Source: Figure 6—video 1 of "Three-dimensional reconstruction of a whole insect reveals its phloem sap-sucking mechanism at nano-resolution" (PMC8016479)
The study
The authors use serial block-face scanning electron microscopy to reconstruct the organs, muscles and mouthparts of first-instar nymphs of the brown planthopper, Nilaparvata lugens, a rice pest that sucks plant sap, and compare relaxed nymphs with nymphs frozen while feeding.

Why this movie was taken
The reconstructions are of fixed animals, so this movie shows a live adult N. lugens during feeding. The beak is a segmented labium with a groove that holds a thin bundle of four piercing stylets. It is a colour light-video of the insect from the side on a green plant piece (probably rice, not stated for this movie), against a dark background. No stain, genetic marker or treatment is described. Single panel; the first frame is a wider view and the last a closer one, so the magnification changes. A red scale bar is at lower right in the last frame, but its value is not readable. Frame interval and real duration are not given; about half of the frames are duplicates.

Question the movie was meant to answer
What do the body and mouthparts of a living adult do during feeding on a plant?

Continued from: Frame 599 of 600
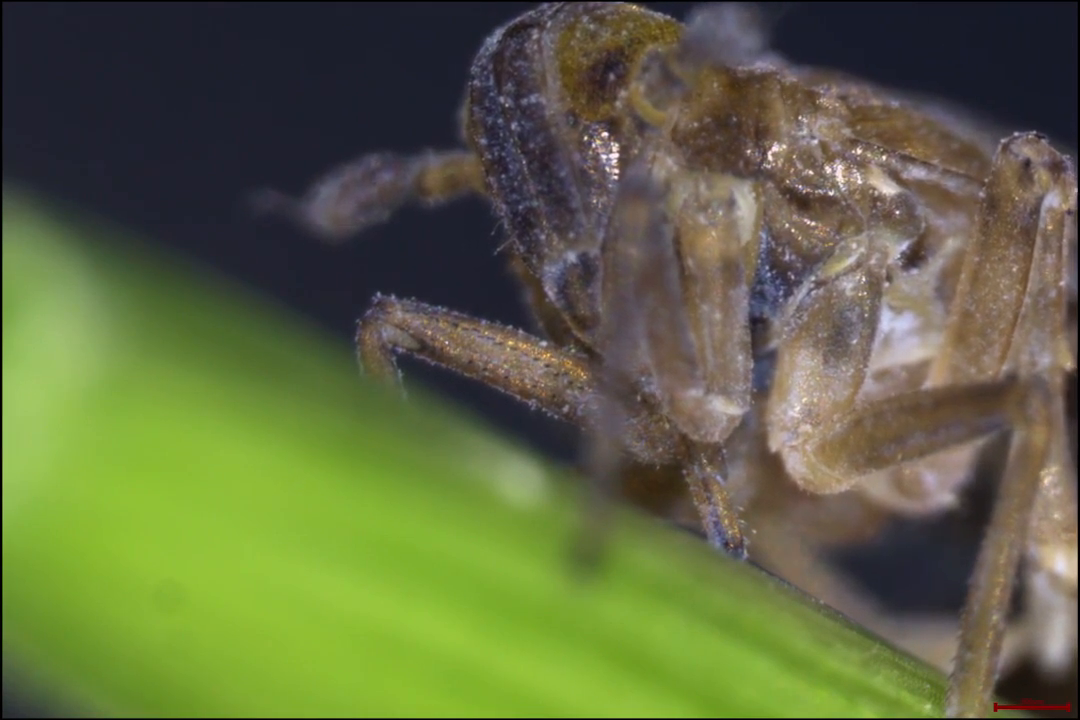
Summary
The planthopper feeds with a four-stylet bundle guided by a segmented labium. In hemipterans generally, head muscles drive the stylets while the labial tip stays outside the plant. Here the legs hold the body over the plant as head and beak adjust. Times are frame numbers, because the real duration is unknown.

At frames 7–27 the authors mark labial bending, and the dark-tipped labium swings forward and partly back. At 29–71 it swings down to the plant's edge and stands more upright, and the body then steps forward and down over fixed feet while the visible labium shortens. Zooms follow, with slight swaying to 163. The head nods forward by 205, the hind knee shifts by 207, and both antennae rise by 271. Frames 281–297 show the probable labial tip held on the plant. The body lunges forward with partial rebounds at 297–331, steps again by 335, settles back by about 350, then creeps forward and down to 463. The rear jerks up at 463–465; the head then sinks until about 520 and stays low to 599. The tip keeps its site throughout the close view.

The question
The movie answers this partly. The living adult braces its legs, swings its labium down to the plant, keeps the probable tip at one site, and makes small movements of head and body above it. The clearest evidence is the labial swing with the forward-down step (29–71), the forward lunges (297–335), and the slow lowering that is then held (about 350–599). The fold itself is hidden by blur and the forelegs, so labial bending is partly inferred from the body advancing over a fixed tip. The authors' caption links head lowering to stylet insertion, and the late descent fits that. No frame shows stylets entering tissue, cibarial pumping or honeydew, so penetration and sap intake are not demonstrated.

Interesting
1. The labial tip stays put while the body lunges and rebounds (297–411). The labium may act as a flexible link that protects inserted stylets from sideways strain. I am sure of the fixed position, fairly sure that the part is the labial tip, and unsure of the function. Unobstructed views from below, with joint angles tracked, would test this.

2. The body moves in two ways: quick forward pitches that rebound, and a slow lowering of the front end that lasts (about 350–520). The pitches might be active pushes and the lowering a yielding of the front legs as stylets advance, or the animal may simply be settling. Confidence is good for the two patterns and low for their roles. Leg tracking combined with electrical penetration graph recording could show whether either coincides with stylet activity.

3. Both antennae rise while the face barely tilts (mostly at the end of 207–271), probably by movement at their own joints, and the forward one is a little lower again by 297. This could be odour or airflow sampling during a feeding stance. I am moderately sure the movement is active, but unsure of its purpose. Controlled odour and air pulses, with filming of intact and antenna-immobilised adults, would test it.

